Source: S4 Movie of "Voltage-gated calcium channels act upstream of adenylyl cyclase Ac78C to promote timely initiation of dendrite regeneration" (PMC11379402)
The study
The authors cut axons or dendrites of sensory neurons in living, unanaesthetised Drosophila larvae with a pulsed UV laser, follow calcium and cAMP in the cell body, and test what these signals do in dendrite regrowth.

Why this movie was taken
It is a representative recording of cAMP after a dendrite cut. The cell body of one ddaC (class IV, nociceptive) neuron in a mid third-instar larva is shown. It expresses the cAMP sensor Flamindo2 (grey; dimmer when cAMP rises). The caption names no RNAi, so this is presumably a control neuron. Confocal, 63x objective, about 1.8 s per frame, about 5 min; scale bar 5 µm. On this setup imaging began 3–6 s after the cut, so the cut itself is not filmed and 0 sec is probably the first image after it. The caption does not say which dendrite was cut. Imaging and the UV laser can also bleach the sensor; sham cuts beside neurons were filmed separately as a control.

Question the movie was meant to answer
Does the sensor's brightness in the cell body change after a dendrite is cut, and if so, when and in which direction?

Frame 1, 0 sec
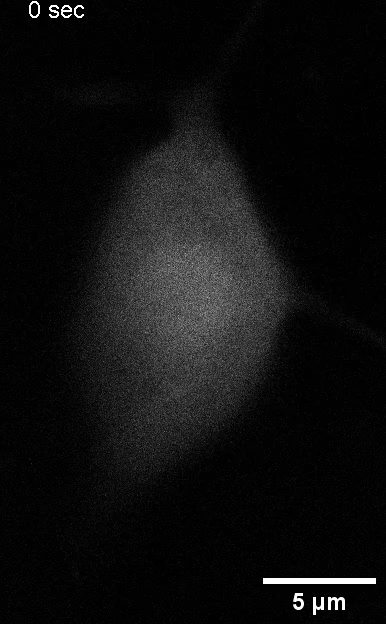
This ddaC neuron is a nociceptor that spreads branched dendrites beneath the larval epidermis and sends one axon to the central nervous system. Its cell body makes most of the proteins any regrowth would need, so news of a distant cut must reach it. cAMP is a candidate messenger: adenylyl cyclases make it, some of them stimulated by calcium-calmodulin, phosphodiesterases degrade it, and it acts largely through protein kinase A. In other injured neurons, calcium and cAMP signalling promote axon regrowth (PMC4896747, PMC4618690); the experiment asks whether a dendrite cut also changes somatic cAMP. Flamindo2 dims when it binds cAMP, so a rise would appear as darkening and a fall as brightening.

Seconds after the presumed cut, the soma is intact and smooth in outline, without swelling or blebs, and still holds its sensor. Thin processes leave its apex and one flank, and the opposite pole tapers, but the frame does not show which is the axon or which branch was severed. Flamindo2 fills the soma and is brightest in a round disc just under 5 µm across, most likely the nucleus, which the sensor has probably entered; this need not mean lower cAMP there. Without a pre-cut image, an earlier cAMP change cannot be excluded. This brightness is the reference for what follows, and slow dimming could also be bleaching.

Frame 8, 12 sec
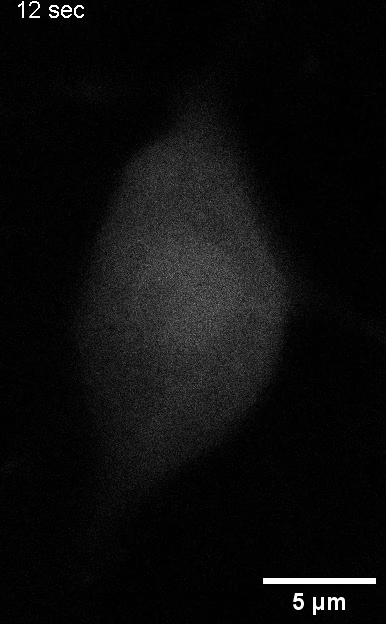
Flamindo2 dims across the soma over these 12 s, the direction expected if cAMP is rising, but a rise is not yet established. The loss builds steadily rather than in one step and is clearest in the bright centre. No dark front spreads in from either process, so the frames do not point to where a signal would enter. If cAMP is rising, adenylyl cyclases are probably outpacing phosphodiesterases, perhaps driven by calcium that entered after the cut. Small, diffusible cAMP could spread through a soma this size within about a second or so, which would fit a cell-wide change.

Two other causes remain. Bleaching would also give a steady early fall. The focal plane has also shifted: the processes fade and one flank of the soma sharpens, so part of the central loss may be optical. Bleaching cannot reverse quickly, so later brightening at a stable focus would favour a cAMP transient. The soma keeps its smooth outline, with no sign of rupture that would leak sensor.

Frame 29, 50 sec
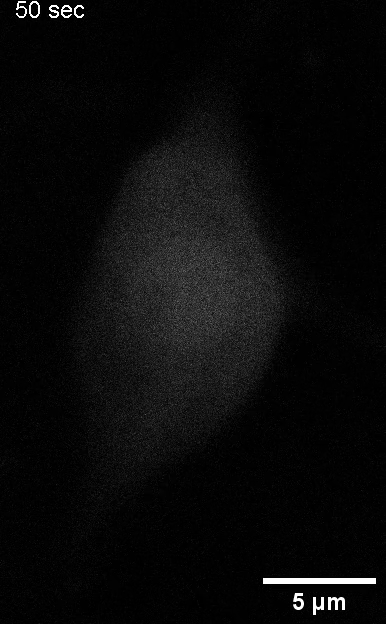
The soma's Flamindo2 signal falls further and then stops falling, as expected if cAMP rises and then holds at a high level. The soma has lost about 39% of its first brightness by about 31 s and stays at that level to 50 s, with no recovery yet. If this is cAMP, phosphodiesterases have probably caught up with adenylyl cyclases, so that synthesis and breakdown approach balance. A level held this long could keep protein kinase A active beyond a brief calcium pulse, though neither calcium nor kinase activity is visible here.

The centre and the surrounding soma dim together, again without a front from either process. The soma shifts and its edges soften and sharpen as the live larva moves, and a brief shift adds to the dip near 31 s, yet the dimming persists, making focus a weaker explanation for the whole loss. Simple bleaching also fits less well: it should keep eroding the sensor that remains, not halt with about three fifths of the signal left. A reversible light-induced dark state could still settle at a steady level. The soma stays intact, with no swelling or blebbing to suggest leakage.

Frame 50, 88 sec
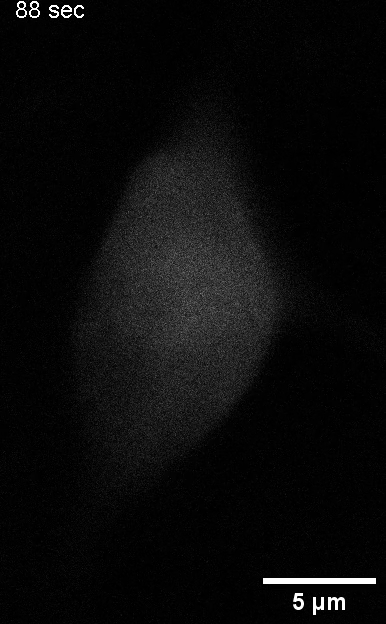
The soma's Flamindo2 signal begins to recover, as expected if cAMP has passed its peak and started to fall. It stays at its lowest level until about 55 s, then creeps upward, more clearly after about 75 s, and by 88 s is roughly 10% above the trough. If this is cAMP, phosphodiesterases have probably begun to outpace adenylyl cyclases, perhaps because a calcium drive has faded or protein kinase A has activated phosphodiesterase as feedback; none of these is visible here. The lowest level lasted only about 25 s.

The gain is small but exceeds the variation between neighbouring frames. It argues against irreversible bleaching as the whole explanation, because bleached sensor cannot brighten again. A return from a light-induced dark state, or a focus shift, could still contribute at this size; the flank process is slightly clearer at 88 s than at 50 s.

The centre and periphery keep roughly the same relative brightness, so no local cAMP change is evident. The soma remains intact.

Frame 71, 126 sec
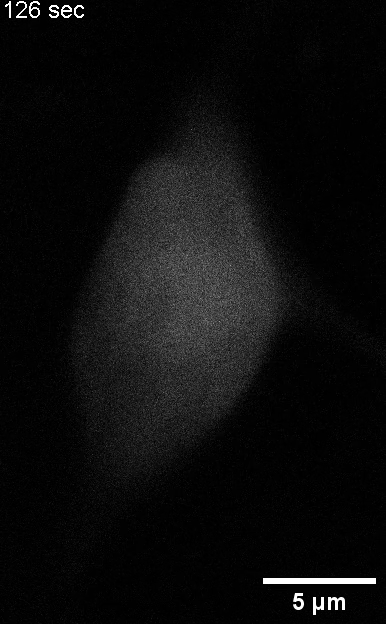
The soma's Flamindo2 signal keeps recovering, as expected if cAMP is falling. Brightness climbs throughout, from about 67% to 83% of its first-image level, faster than in the previous interval, and the nucleus and the soma around it gain by a similar fraction. Phosphodiesterases are probably now removing cAMP clearly faster than adenylyl cyclases make it.

Irreversible bleaching cannot produce this rise, so the dimming and continuing return favour a cAMP transient lasting a minute or more. Focus remains a partial rival, because the flank process also sharpens by 126 s, but around 108 s that process was no clearer than at 88 s while the soma was already brighter. Many single-fluorophore indicators also respond to pH (PMC5544736), so if Flamindo2 does too, a passing acidification after injury could mimic this course. The soma remains intact, and no front enters from either process.

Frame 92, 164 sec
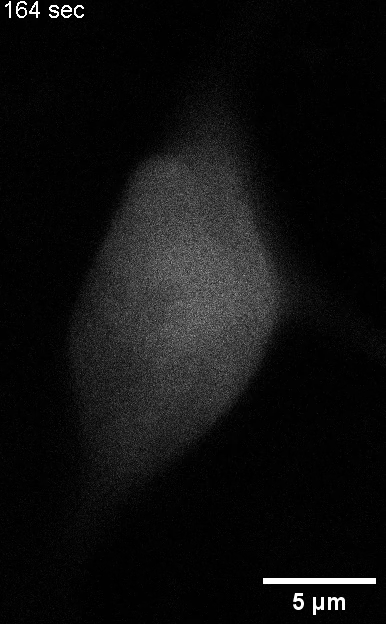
The soma's Flamindo2 signal recovers fastest in this interval and passes its first-image brightness, as expected if cAMP falls below the level it already had when filming began. The soma brightens steadily, crosses the starting level at about 159 s and reaches about 104% of it by 164 s. This suggests that the first image was taken when cAMP was already rising, or that the neuron rested at a higher cAMP level than it has now. Phosphodiesterases are probably removing cAMP well ahead of synthesis. The signal still returns about four times more slowly than it first fell, which might mean that synthesis tapers off rather than stopping abruptly.

The soma around the nucleus has regained proportionally more than the nucleus. This might mean that nuclear cAMP falls later, but a changing focal plane could produce the same difference.

The continued rise strengthens the case for a reversible signal. Focus alone explains it poorly: the flank process fades and a process at the opposite pole sharpens around 144–151 s, then the flank process returns, while the soma keeps its gain throughout. Recovery from acidification, or from a light-induced dark state, could still look similar. The soma remains intact, and brightening does not spread in from any process.

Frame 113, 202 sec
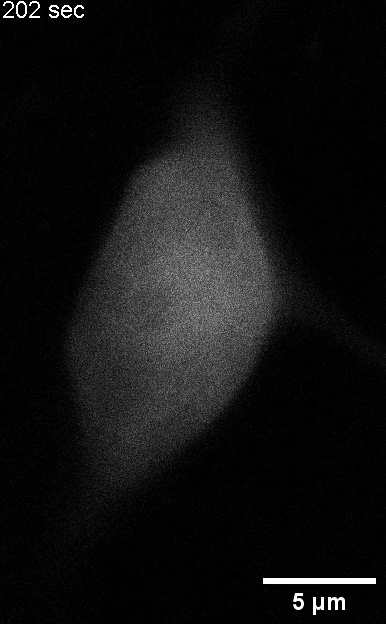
The soma's Flamindo2 signal keeps recovering, but more slowly, as expected if cAMP is still falling toward a lower level. The soma brightens from about 104% to 112% of its first-image level by 184 s, then more gently to about 117% by 202 s. Phosphodiesterases probably remove less cAMP per second as its concentration drops, so the decline would slow naturally as breakdown and basal synthesis come back toward balance. Slow bleaching could also be holding back part of the rise, so brightness alone does not say how much cAMP remains.

A darker patch, a little under 2 µm across, lies within one side of the bright disc that is probably the nucleus. It is probably the nucleolus, a dense body that the sensor enters poorly, rather than a spot of high cAMP: it brightens in step with the disc around it. The sustained gain still favours a reversible signal, though recovery from acidification or a dark state remains possible. The soma stays intact.

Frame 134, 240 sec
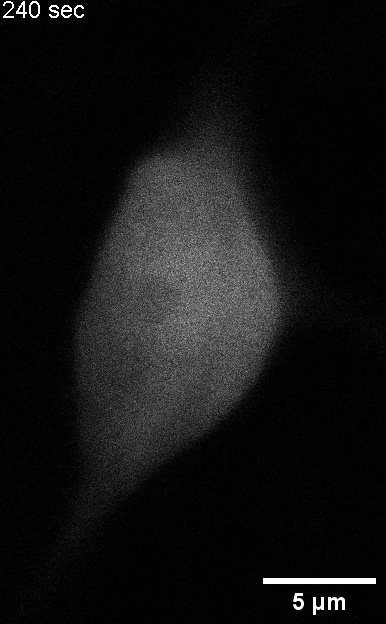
The soma's Flamindo2 signal is still rising slowly, as expected if cAMP continues to drift down. Mean brightness climbs from about 117% to 127% of its first-image level between 202 and 240 s. Most of this gain lies outside the nucleus, while the nucleus itself rises by only a few per cent. Phosphodiesterases are probably still slightly ahead of adenylyl cyclases. Part of the gain may be optical, because the process at the pole opposite the apex sharpens again while the flank process fades, as the focal plane moves through the cell. No second dimming appears, so the frames give no sign of repeated cAMP pulses.

The darker patch in the nucleus varies in clarity but stays in the same place, which supports a fixed, sensor-poor structure such as the nucleolus. The soma stays intact, without swelling or blebs.

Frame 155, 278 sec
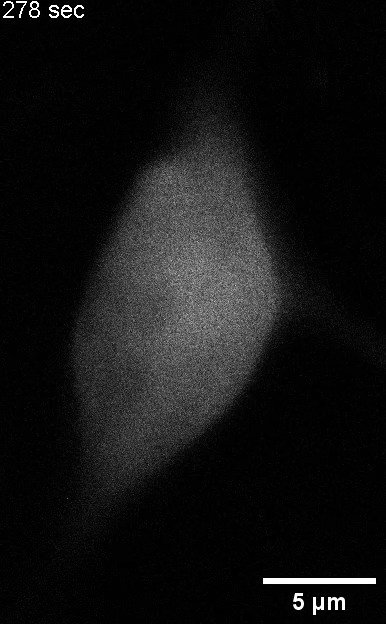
The soma's Flamindo2 signal approaches a steady level, so cAMP is probably settling, with adenylyl cyclase and phosphodiesterase activity close to balance. Mean brightness gains only a few per cent more, from about 127% to 130% of its first-image level, and is nearly flat after about 260 s, with no second dimming. The opposite-pole process sharpens around 245–252 s, when the nucleus briefly looks about a tenth dimmer, and both changes reverse within about 10 s, so this is a focus shift rather than a new cAMP pulse. The mean over the whole soma barely follows it, which further weakens focus as the cause of the much larger slow dimming and recovery.

Taken together, the course fits one cell-wide cAMP transient, half reversed by about 150 s and settling over roughly four minutes, rather than a lasting rise or repeated pulses. Because the signal ends well above its first-image level, cAMP was probably already raised in that first image, unless a shift in focal plane accounts for the difference. Protein kinase A targets could stay phosphorylated after cAMP falls, so a brief signal might still influence later regrowth, but this movie shows neither. Without a pre-cut baseline or this cell's sham control, the resting level and dependence on the cut remain unproven. The soma remains intact.

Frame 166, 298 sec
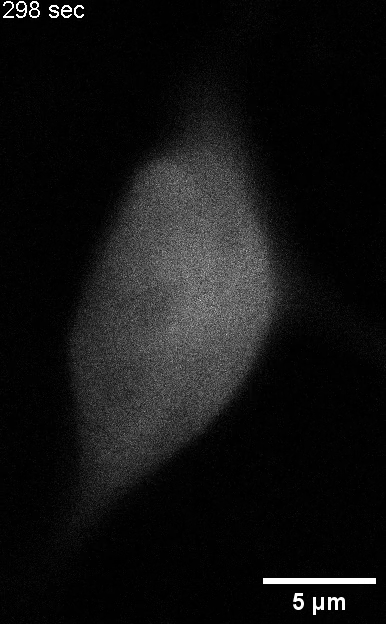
The soma's Flamindo2 signal did not change beyond frame-to-frame variation over these last 20 s, so cAMP is probably near its late steady level, with synthesis and breakdown in balance. The opposite-pole process sharpens briefly at 281 s as the larva moves, but the soma's overall brightness does not follow. The darker patch in the nucleus and the dim area farther from the flank process keep roughly the same place, as expected for fixed cell structure rather than local cAMP.

The signal has now been level for only about 40 s, at about 130% of its first-image brightness, so this cell shows one dimming, a trough of about 25 s and a gradual return that overshoots the first image, with no second pulse. That fits a single cAMP rise already under way when filming began. In the study's companion movie of another neuron after a dendrite cut, with the adenylyl cyclase Ac78C knocked down, the soma dims by only about 7–10% and stays there. That supports cAMP synthesis as the main cause of the deeper dimming here over bleaching, a pH change or a dark state, though these are single cells. The soma stays intact to the end, so it survives this period; whether its dendrite regrows lies beyond this movie.

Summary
After injury, a neuron's soma can receive news of the damage through second messengers. Adenylyl cyclases make cAMP, phosphodiesterases remove it, and protein kinase A is a main target. In this ddaC soma, Flamindo2 dims from the first image after the presumed cut and loses about 39% of its brightness by about 31 s, so cAMP probably rises as synthesis outpaces breakdown. The signal stays at its lowest until about 55 s, suggesting a brief balance at raised cAMP. It then recovers, slowly until about 90 s and fastest between 126 and 164 s, as expected if phosphodiesterases are lowering cAMP. It passes its first-image brightness at about 159 s, keeps rising more slowly, and levels off from about 260 s at about 130% of the first image. The first image was therefore probably taken when cAMP was already raised, although a shift in focal plane may add to the difference.

The whole soma dims and recovers, and no front enters from a process. It stays intact, without swelling or blebs. Recovery argues against irreversible bleaching, and the focus shifts do not track the slow course. In the companion movie of another neuron with the adenylyl cyclase Ac78C knocked down, the soma dims by only about 7–10% after a dendrite cut, which supports new cAMP synthesis as the cause here. Kinase activity is not visible.

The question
Yes, the sensor's brightness changes: it falls from the first image, reaches its lowest level at about 31–55 s, then rises past its starting brightness at about 159 s and levels off by about 260 s. The 0 and 50 s frames show the fall, 88 and 126 s the early return, 164 s the return to the starting level, and 240 and 298 s the higher late level. In cAMP terms, this fits one transient rise, half reversed by about 150 s.

The movie answers the direction and timing of the brightness change clearly, but its cause only partly. It lacks a pre-cut baseline, so the true onset and resting level are unknown. Without this cell's sham control, dependence on the cut is unproven. The Ac78C comparison makes a pH change or dark state less likely as the main cause, but it is one cell against another.

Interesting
1. The signal falls within about 30 s, stays low for about 25 s, and recovers over more than three minutes, so synthesis might taper while phosphodiesterases clear cAMP. Sensor saturation probably does not create the trough: saturating cAMP removes 75% of Flamindo2's brightness (PMC4069001), whereas the trough is still nearly half of the late level. I am sure of the shape, but not the mechanism. Inhibiting phosphodiesterases should prolong the dimming.

2. No front crosses the soma. In the companion calcium movie, a calcium wave crosses the soma in a second or two, before a movie like this one would begin, so any cAMP front could have been missed, or cAMP might be made throughout the soma. I am fairly sure no front is visible, but unsure which explanation holds. Faster imaging of calcium and cAMP, started before the cut, could separate them.

3. The bright central disc is most likely the nucleus, and the fixed dark patch inside it the nucleolus. The nucleus ends at about 120% of its first-image brightness, and the measured areas of the soma around it at about 140–160%. Nuclear cAMP might stay higher for longer, but the focal plane also drifts, so I am unsure. Nuclear and nucleolar markers would identify the structures, and nucleus-targeted Flamindo2 could test whether the two compartments differ.

